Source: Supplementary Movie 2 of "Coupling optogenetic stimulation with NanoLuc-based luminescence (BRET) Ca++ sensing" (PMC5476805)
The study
The authors build CalfluxVTN, a genetically encoded calcium sensor joining the luciferase NanoLuc, a calcium-binding troponin C domain and the fluorescent protein Venus. It glows with its substrate furimazine, so it needs no excitation light, and they test it alongside light-activated proteins in cultured cells and neurons.

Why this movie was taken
It tests the sensor together with melanopsin (Opn4), a blue-light-sensitive photopigment. Cultured HEK293 cells express both from one construct. They receive a blue light pulse (marked by a gray flash; 10 s in the matching figure) and 1 µM thapsigargin, a drug acting on intracellular calcium stores. The caption does not say whether retinal was added. Single panel, 40x objective; colour is the yellow/blue emission ratio, 0 (black/blue) to 9 (yellow/white), higher meaning more cytosolic calcium; background is masked to black. Acquired at 0.5 Hz (one image every 2 s); many file frames are repeats. No clock or scale bar is visible in the frames supplied.

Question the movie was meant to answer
Does cytosolic calcium change in these cells with the light pulse or the drug, and if so when, in which cells and for how long?

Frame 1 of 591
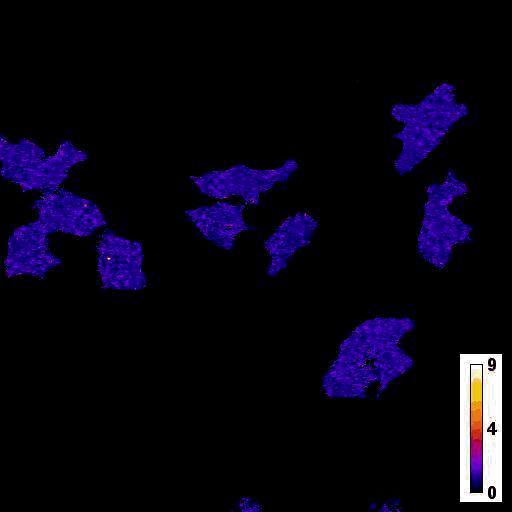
These HEK293 cells hold their cytosolic calcium low and even, as resting cells do when SERCA pumps load the ER and plasma-membrane pumps export what leaks in. Their CalfluxVTN ratio sits just above 1 on the 0 to 9 scale in every cell, whether isolated or touching neighbours, with no wave or hot region. The few high specks, and the ragged gap in the large lower cell or cell group, are probably noise or masking where luminescence is weak.

In the sensor, calcium binding to troponin C changes the coupling between NanoLuc and Venus, so more energy passes to Venus and the ratio rises. Each cell should also carry melanopsin, which needs retinal to absorb blue light. In other HEK293 work it couples to Gq and light raises calcium strongly [PMC3619500]: phospholipase C makes IP3, and IP3 receptors release ER calcium. The light pulse will test that route. Thapsigargin bypasses the receptor by blocking SERCA, so the ER's unopposed leak fills the cytosol and store depletion can open calcium entry, typically a slower, longer rise.

NanoLuc itself emits blue light, which could in principle excite melanopsin, but the low ratio gives no sign of strong self-activation. One frame cannot exclude brief spontaneous transients.

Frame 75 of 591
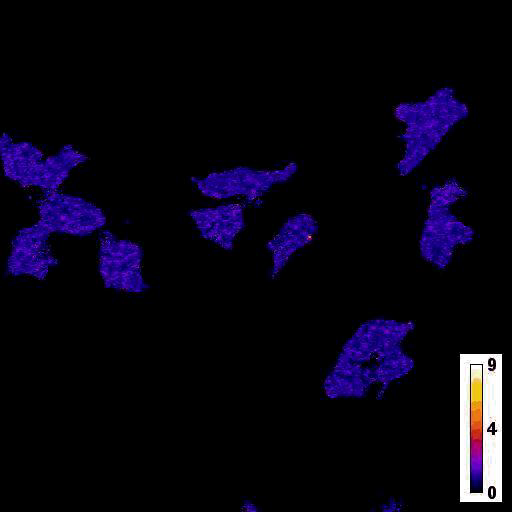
The HEK293 cells stay at resting calcium throughout this stretch of about two and a half minutes. The CalfluxVTN ratio remains just above 1 in every cell, with no rise that spreads through a cell or passes to a neighbour, so pump uptake and export probably still balance leak. No light flash occurs, so this is an unstimulated baseline.

The isolated high specks turn up in different cells and do not persist or spread, which supports noise over local calcium release. The gap in the large lower cell or group widens gradually while the outlines of dim cells thin, as expected if luminescence fades slowly toward the masking threshold as furimazine is used up.

The steady baseline strengthens the case that NanoLuc's own glow is not driving a sustained melanopsin response. It cannot tell whether that glow is too weak, the pigment lacks retinal, or signalling had already adapted before recording.

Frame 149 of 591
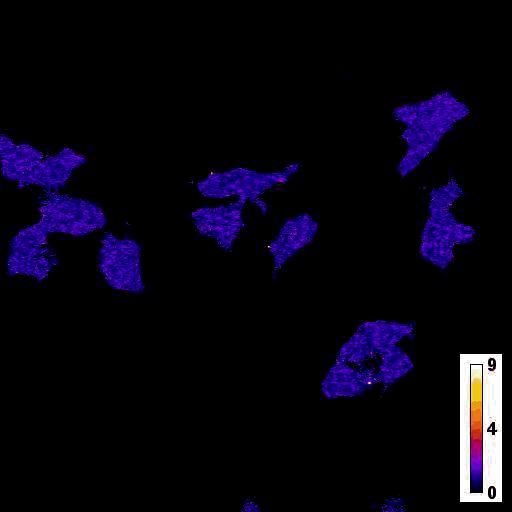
The HEK293 cells remain at resting calcium for another two and a half minutes, their CalfluxVTN ratio still just above 1. Leak into the cytosol is probably still matched by SERCA uptake and plasma-membrane export, so the ER stores that both stimuli draw on should remain filled, although this cytosolic sensor does not report store content directly. The one departure is very small: the cell beneath the left cluster's upper pair drifts from about 1.15 to 1.3 for some 20 s and returns, possibly a slight spontaneous release or entry confined to that cell.

No light flash occurs, and nothing resembles either the abrupt rise expected from IP3-driven release or the climb expected from SERCA block. The few high specks lie mostly at cell edges and around the gap in the large lower cell or group, where weak luminescence makes the ratio unreliable, and none recruits the surrounding cytosol as a calcium wave would. This longer quiet baseline means that a later rise shared by many cells would be hard to attribute to spontaneous activity.

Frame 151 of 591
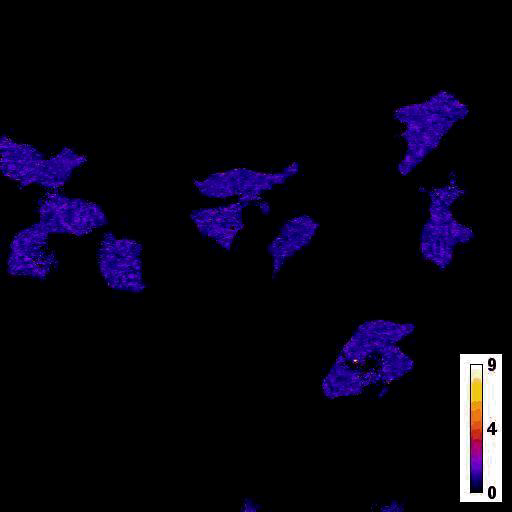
The HEK293 cells keep their cytosolic calcium at rest over this very short interval. The CalfluxVTN ratio stays just above 1 in every cell, and no light flash appears. The slightly grainier ratio in the cells of the left-hand cluster is no larger than the flicker between neighbouring images, so it does not show that IP3-driven release has begun.

The high specks at the edges of the central cells vanish, and the one by the gap in the large lower cell or group reappears elsewhere along that gap, without raising calcium in the surrounding cytosol. Local calcium puffs can also be this brief, but specks confined to dim margins are better explained by noise in a ratio of two weak signals. A few seconds of quiet adds little to the baseline, and says nothing yet about whether melanopsin can respond.

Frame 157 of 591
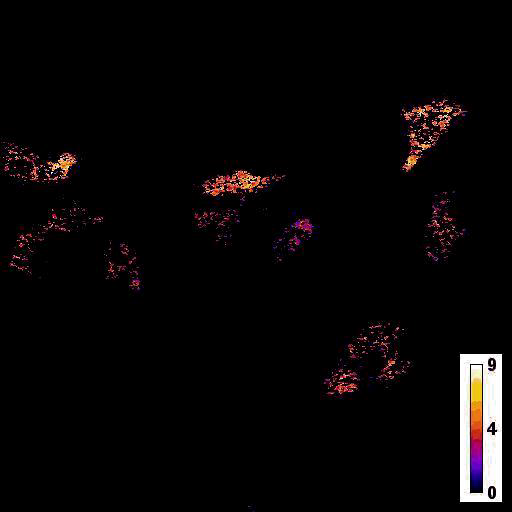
The HEK293 cells have responded to the 10 s light pulse with a steep rise in cytosolic calcium, probably because melanopsin drove Gq, phospholipase C and IP3, opening ER calcium channels. Before the pulse the CalfluxVTN ratio was just above 1 everywhere. In the first image after it, the upper central cell, the upper right cell and the right member of the left cluster's upper pair read about 4 to 6, while most others show scattered pixels near 3 to 4, and the small cell right of centre and the cell below the central one reach only about 2.5 to 3. In other work, melanopsin-expressing HEK293 cells peaked about 15 s after light and untransfected cells did not respond [PMC4234672].

This spread probably reflects differing melanopsin levels, store content or response timing, since the pulse hides the onset. About three quarters of the cell area falls below the mask, perhaps because energy transfer to Venus depletes the NanoLuc channel or total light is low, so the weaker cells' values are uncertain and a brief flash afterglow is not excluded. A true response would mean melanopsin has usable retinal and was not fully desensitised by NanoLuc's glow.

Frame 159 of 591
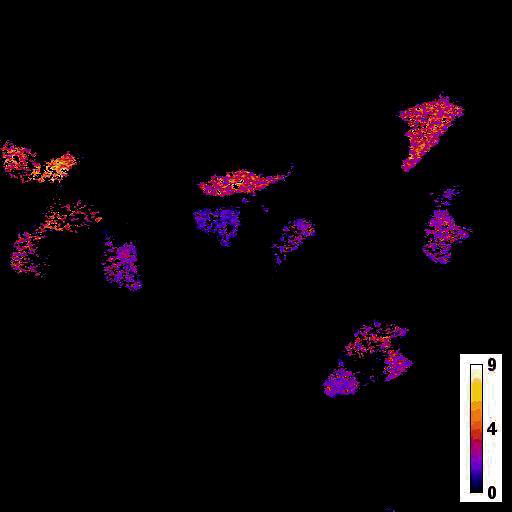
Most HEK293 cells are already clearing calcium from the cytosol, probably because SERCA and plasma-membrane pumps now outpace a waning IP3-driven release. The upper central and upper right cells fall from about 4 to 5 to about 3.5 within 4 s, and the cell below the central one is almost back at its resting level, near 1. The upper pair in the left cluster and the two cells beneath it recover more slowly: the right member of the pair still reads about 4.6. Slower IP3 breakdown, stronger melanopsin signalling or weaker pumping could each explain this.

Such different recoveries, even between cells that began similarly high, favour a true calcium response over a shared flash afterglow, though dim cells would be distorted longest. Pixels return above the mask as the ratio drops, which fits NanoLuc emission recovering as less energy passes to Venus. So rapid a decline also suggests that SERCA is not yet blocked by thapsigargin.

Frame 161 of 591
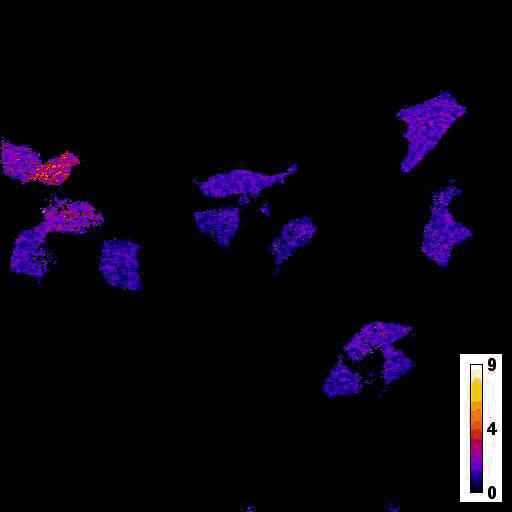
Nearly all the HEK293 cells have brought cytosolic calcium back close to rest within another 4 s. The upper central and upper right cells drop from about 3.5 to about 1.5 on the CalfluxVTN ratio, against a resting value just above 1, and the lower group and the other right-hand cells settle at about 1 to 1.4. Release through IP3 receptors has probably largely stopped, leaving SERCA and plasma-membrane pumps to clear the remainder.

The left cluster lags: the right member of its upper pair still reads about 3 and the cell beneath it about 2, both falling. The left member of the pair has dropped to about 2 despite touching its higher neighbour, so recovery seems set mainly within each cell, with little sign of calcium or IP3 spreading between them. Afterglow is also less likely, since the well-filled upper central cell had read higher than sparser, apparently dimmer cells. The return to rest gives no sign of thapsigargin's sustained rise.

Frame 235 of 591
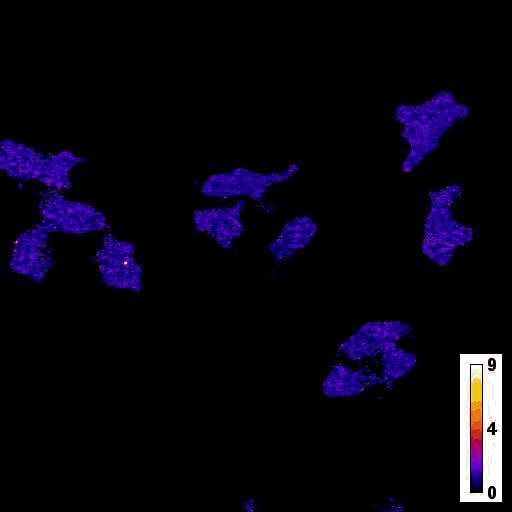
The HEK293 cells have finished clearing the light-evoked calcium and are holding it at rest. The lagging left-cluster cells are the last to recover: the right member of the upper pair falls from about 3, and the cell beneath it from about 2, to the shared CalfluxVTN ratio just above 1 within roughly 8 to 16 s. Every cell then stays flat for over two minutes, with no oscillation, second peak or spreading wave.

Melanopsin can signal for a long time after light in other settings, so this single spike suggests that receptor desensitisation, IP3 breakdown or IP3-receptor inactivation ended the release; in other HEK293 work, beta-arrestin speeds melanopsin's shut-off [PMC4234672]. Partial store depletion could contribute. SERCA is probably refilling the ER, though this cytosolic sensor cannot show it.

The ratio gives no sign that thapsigargin has acted yet. The brief specks, including one inside the lower right cell of the left cluster, never recruit surrounding cytosol, so noise remains likelier than local release.

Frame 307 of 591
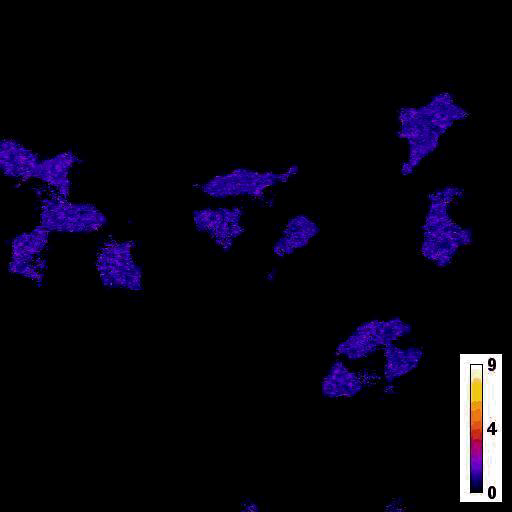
The HEK293 cells keep cytosolic calcium at rest throughout this interval of nearly two and a half minutes. Every cell holds a CalfluxVTN ratio just above 1, including the left-cluster cells that recovered last, and no oscillation or delayed second rise appears. Whatever melanopsin activity outlasts the pulse is evidently too weak to drive a visible global release. The prolonged recovery has probably given SERCA time to refill the ER, though the cytosolic ratio cannot confirm that.

There is still no slow, shared climb to suggest that thapsigargin has blocked SERCA; the movie does not yet show whether the drug has been added.

The small cell right of centre shows a few brief high specks at scattered sites, but its surrounding cytosol stays at rest and for its area they are no more frequent than in the other cells, so noise explains them better than local calcium puffs.

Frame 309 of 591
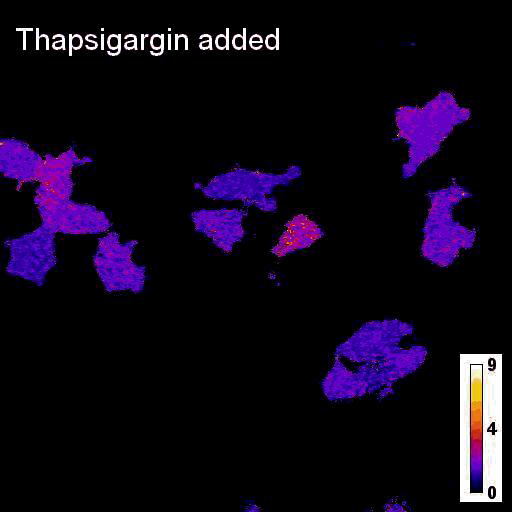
The HEK293 cells have begun a new, uneven rise in cytosolic calcium around the thapsigargin addition, consistent with SERCA block leaving the ER leak unopposed. The small cell right of centre leads: its CalfluxVTN ratio jumps from 1 to about 2.3 in one image, just before the label appears, then to about 2.7. In the left cluster, the right member of the upper pair follows at about 2.2, and the right-hand cells and the cell beneath that pair reach about 1.7 to 1.8. The upper central cell and the lower left cell of the cluster barely change, at about 1.3.

The small cell responded weakly to light, so a poor store is an unlikely reason; low melanopsin signalling fits better. The upper central cell shows the reverse order, so the two stimuli probably act through different steps.

The abrupt step may hide a recording gap, and disturbance from adding liquid could contribute. In that same image the cell outlines fill by about a third, back to their extent at the start of the movie, which suggests brighter luminescence, perhaps from mixing or fresh furimazine; this may explain the small step of 0.1 to 0.4 shared by the other cells, but not so selective a rise.

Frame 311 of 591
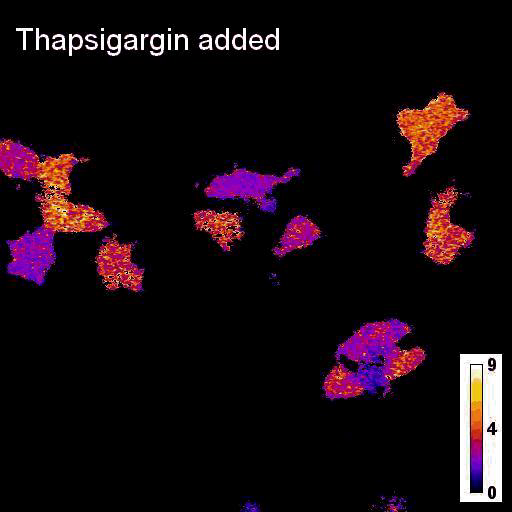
The HEK293 cells are now flooding their cytosol with calcium, as the ER leak (and perhaps store-operated entry) outruns removal once thapsigargin blocks SERCA. The CalfluxVTN ratio climbs from about 2 to 4.5 in the upper right cell, in the right member of the left cluster's upper pair and in the cell beneath it. The upper central cell and lower left cluster cell reach only about 2.4.

The small cell that led is now overtaken: it creeps on from about 2.7 to 3 while others pass it, so its net release is probably already limited by a small store or strong export. The lower structure looks like several cells: its two ends reach about 3 to 4 while the middle is still below 2, arguing against free calcium exchange between them.

Two image steps, 4 s, are fast for leak alone; in other HEK-293 work, 1 µM thapsigargin in calcium-free medium took about 90 s to bring cytosolic calcium to its peak [PMC10083721]. Either acquisitions were skipped, or adding liquid also triggered release, for example through ATP and purinergic receptors.

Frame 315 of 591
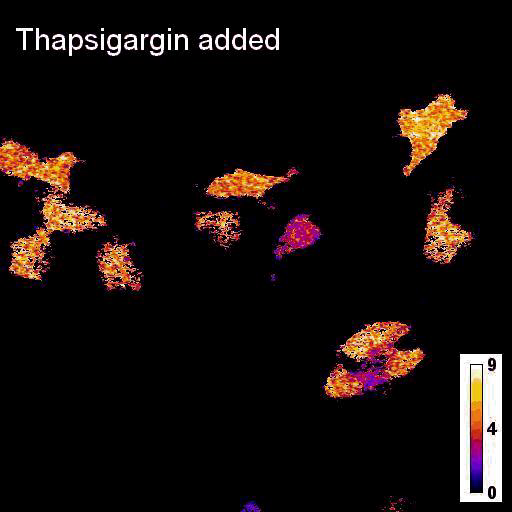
Nearly all the HEK293 cells now share a high cytosolic calcium load, as the laggards catch up with the early responders. The upper central cell climbs from about 2.4 to about 5 on the CalfluxVTN ratio, the lower left cluster cell from about 2.4 to nearly 6, and the top of the lower group from about 2.7 to 5. Each brightens throughout its body without a travelling front, which suits distributed ER leak after SERCA block, although 8 s is still fast for leak alone.

The early cells are already flattening near 5 to 6. Removal may be balancing leak and any store-operated entry, or the sensor may be nearing saturation.

Several cells that responded weakly to light now rise strongly, so melanopsin signalling, rather than store content, probably limited them. The small cell right of centre remains the exception: it levels off at about 3.5 despite having risen first, perhaps through a small store or strong export. The middle of the lower group also rises late and only to about 3.

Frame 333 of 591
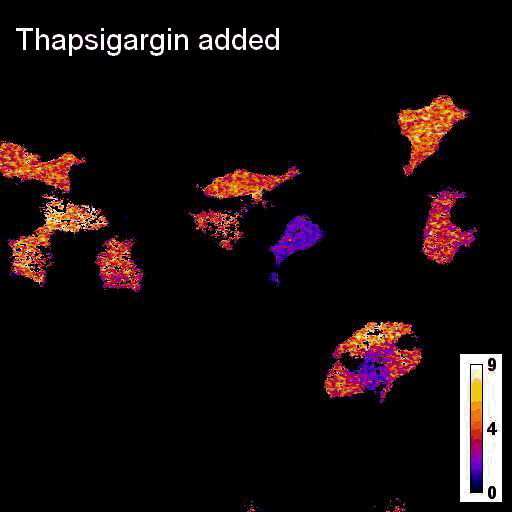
Most HEK293 cells pass their calcium peak about 16 to 24 s after the rise began and start clearing the load slowly, probably because plasma-membrane pumps must export it while SERCA is blocked. The CalfluxVTN ratio falls from nearly 7 to about 5 in the upper right cell, from about 5.5 to 4.5 in the upper central cell, and to about 4 in the right-hand cell below and the lower right cell of the left cluster. The light response largely cleared within a few images, whereas this decline is still incomplete after many more, supporting impaired ER uptake, continued leak or store-operated entry.

Cells keep separate timetables: the cell beneath the left cluster's upper pair holds near 6 throughout while its neighbours fall, perhaps through longer release or entry. Part of its signal lies at the top of the display scale, so its peak may be understated and sensor saturation is not excluded. The small cell right of centre, the first to rise, has fallen from about 3.5 to 1.7, and the middle of the lower group from about 3.6 to 2.4, so in both export already exceeds any remaining leak or entry.

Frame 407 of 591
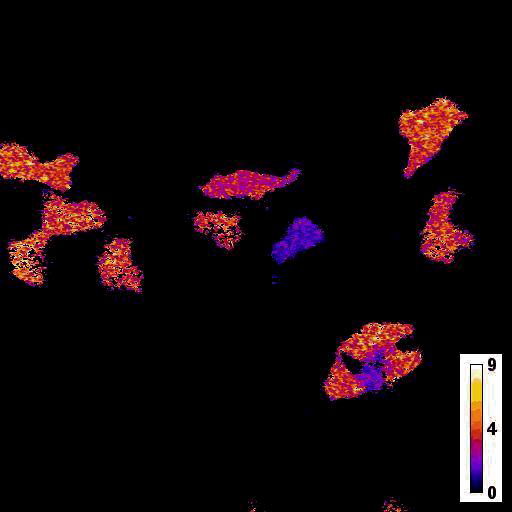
Nearly all the HEK293 cells raise their cytosolic calcium a second time, so clearance is interrupted by renewed supply rather than simply stalling. CalfluxVTN falls to a trough about 60 to 90 s after the thapsigargin response began, then climbs again: from about 4.4 to 5.3 in the upper right cell, from about 4.3 to 5.5 in the left cluster's upper pair, and by about 0.5 to 0.8 in most others, before easing once more. Store-operated entry through STIM–Orai channels probably drives this slower hump: in other HEK-293 work the ER empties under thapsigargin with a time constant near 165 s, and external calcium adds to the transient [PMC10083721]. Removing external calcium would test this.

The cell beneath the upper pair swings most, from about 6 down to 2.7 and back above 4, while the pair above it is climbing toward its second peak as it bottoms out. That opposition shows separate cellular control. Fluctuating entry and export could explain it, as could ER cycling through incompletely blocked SERCA.

The small cell right of centre shows no second rise and sits near 1.4, slightly above its rest of 1, suggesting little net entry there.

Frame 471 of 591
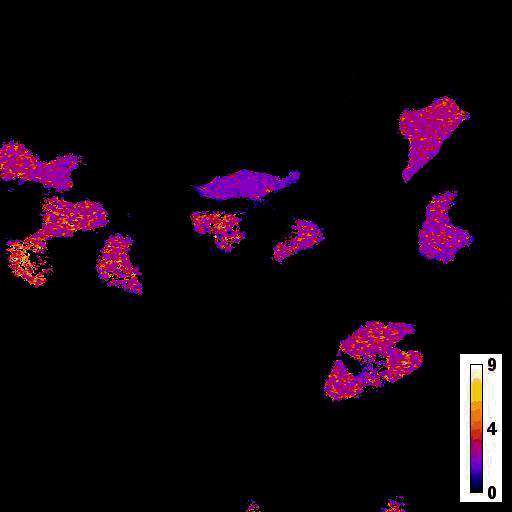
Most HEK293 cells clear calcium steadily through this interval: export now outpaces ER leak and any store-operated entry, and the second rise is spent. CalfluxVTN eases from about 4.3 to 3 in the upper right cell, from about 4 to 2.8 in the right-hand cell below, and from about 3.4 to 2.2 in the upper central cell, still about twice its rest. Calcium-dependent inactivation of Orai channels or a strengthening plasma-membrane pump could explain this.

The cell beneath the left cluster's upper pair fluctuates again but less widely, dipping from about 4 to 3.6, returning to just over 4 and then falling to about 3.2. Repeated swings suggest it alternates between release or entry and removal, perhaps with some SERCA still working.

The small cell right of centre instead climbs from about 1.4 to nearly 3 over roughly two minutes, which weakens the idea that it has little net entry. Delayed entry or failing export is possible. Its outline thins only modestly as it rises, so fading luminescence is unlikely to explain a doubling, though it could contribute.

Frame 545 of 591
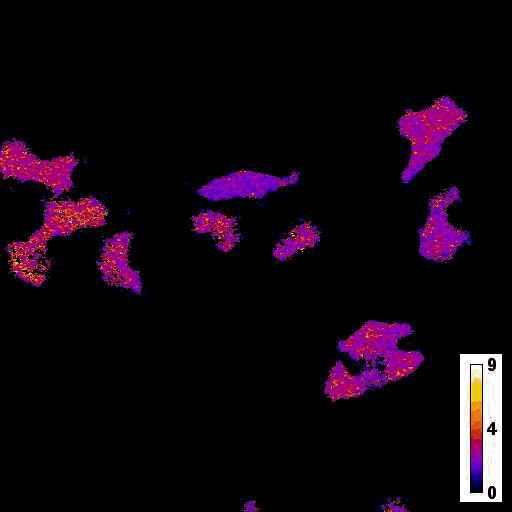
Most HEK293 cells bring their slow clearance almost to a standstill, with export only just outpacing ER leak and store-operated entry. CalfluxVTN eases from about 3 to 2.8 in the upper right cell and from about 2.8 to 2.5 in the right-hand cell below, mostly early in the interval, and the upper central cell levels off near 2, still about double its resting value. The lower left cluster cell remains highest, about 3.9 falling to 3.5. This long tail fits SERCA staying blocked: plasma-membrane pumps must do most of the work, and their drive weakens as calcium falls.

The cell beneath the left cluster's upper pair still fluctuates, from about 3.2 down to 2.9 and up to about 3.4 twice, with a third rise under way at the end, smaller swings than before. The pair's right member rises modestly alongside it, to about 3. Having earlier moved in opposition, they may now be coinciding by chance; a shared signal such as released ATP is possible.

The small cell right of centre peaks just above 3 and then slips to about 2.8. Its outline keeps thinning meanwhile, so weak-signal bias is not pushing its ratio up, and a real, sustained calcium load is the likelier reading.

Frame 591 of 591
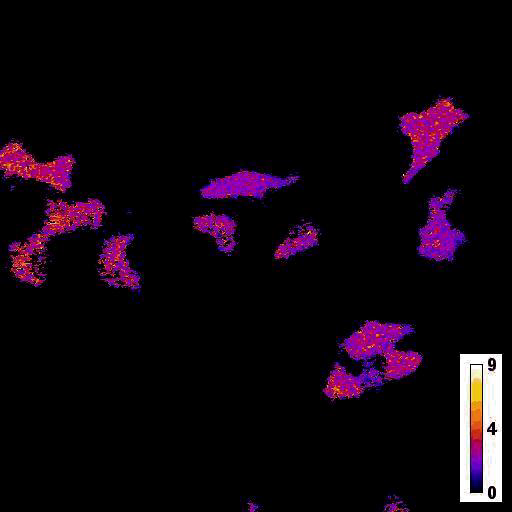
Most HEK293 cells end with calcium still two to three times rest, more than nine minutes after the thapsigargin response began, their slow clearance having stalled. CalfluxVTN levels off near 2.5 in the right-hand cell, while the upper right cell edges back to about 3 and the upper central cell to just over 2. Residual ER leak or store-operated entry probably now matches plasma-membrane export, although fading luminescence, suggested by thinning outlines, could bias dim cells.

The left cluster still fluctuates. The cell beneath the upper pair rises to about 4 and the lower right cell to nearly 4 together, then they ease to about 3.3 and 3. The pair's right member dips meanwhile and rises as they fall, so its earlier alignment with the cell beneath was probably chance, and a cluster-wide signal looks less likely.

Overall, light evoked a brief spike that cleared within seconds in most cells, whereas thapsigargin's rise outlasts the movie. That contrast fits intact versus blocked SERCA, but without vehicle or melanopsin-free controls this movie cannot prove either mechanism.

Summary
These HEK293 cells keep cytosolic calcium low by balancing leak against SERCA uptake into the ER and plasma-membrane export. CalfluxVTN stays just above 1 from frame 1 to 151, about 5 min. After the 10 s light pulse (frames 152–156), the ratio reads about 4–6 in the strongest cells at frame 157. Melanopsin probably drove this through Gq, phospholipase C and IP3-triggered ER release. Most cells are near rest by frame 161, within about 10 s of the pulse ending; slower left-cluster cells recover by about 165–169, and all stay at rest through 307.

Around the thapsigargin addition (308–309), calcium rises again, at different times in different cells. Most reach about 5–7 at frames 316–320, fall to a trough near 340–350, rise a second time to peaks at about 370–400, then clear slowly and level off well above rest by about 490–591. SERCA block with continued ER leak fits the first peak, and probably store-operated entry the second rise and long tail. Apart from the five flash frames every frame is a new image, so one frame is 2 s; a gap at the drug addition remains possible.

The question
Yes: cytosolic calcium rises after both stimuli. The movie answers clearly for thapsigargin and partly for light. After light, frame 157 shows strong rises in the upper central, upper right and one left-cluster cell, with weaker, less certain rises elsewhere; frames 159–161 show fast recovery. The pulse hides the onset, and sparse pixels leave some afterglow contribution possible, though unequal recoveries favour real calcium. In other work, light raised calcium in melanopsin-expressing HEK293 cells but not in untransfected ones [PMC4234672]. After thapsigargin, frames 308–320 show rises in all cells, small in two, and ratios of about 2–3.5 persist at 591, more than nine minutes later, so full duration is unknown. Without vehicle, melanopsin-free or retinal-free controls, the movie does not prove which molecules cause either rise. The first peak comes about 20 s after the rise starts, against about 90 s for 1 µM thapsigargin in calcium-free medium elsewhere [PMC10083721], so disturbance or a recording gap may contribute.

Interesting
First, cells rank differently for the two stimuli. The small cell right of centre responds weakly to light and leads after thapsigargin, yet peaks at only about 3.5 and falls early; it then climbs alone from about 1.4 to 3 (frames 415–475). The middle of the lower group also has a small early peak. Melanopsin level, store content, entry or export may differ; I am moderately sure of the ranking, less of its cause. Tagged melanopsin plus an ER calcium sensor would test this.

Second, thapsigargin's response has two peaks in nearly all larger cells, and on top of that the cell beneath the left cluster's upper pair swings repeatedly (333–591), often opposite to its neighbour. Store-operated entry could explain the shared second peak; incomplete SERCA block or varying entry could explain the swings. I am fairly sure of both patterns, unsure of mechanism; Orai block, calcium-free medium or higher doses would separate these.

Third, cells at 157 are sparse, yet many at similar ratios are well filled at 333. High energy transfer alone therefore explains the dropout poorly; low luminescence or flash recovery is likelier. Cell outlines filled by about a third in one image at the drug addition, so fresh furimazine or mixing could have helped later. A milder dropout after the flash also appears in the authors' movie of neurons carrying a different light-activated protein. I am moderately sure; separate emission channels and a calcium-insensitive NanoLuc–Venus control would test it.

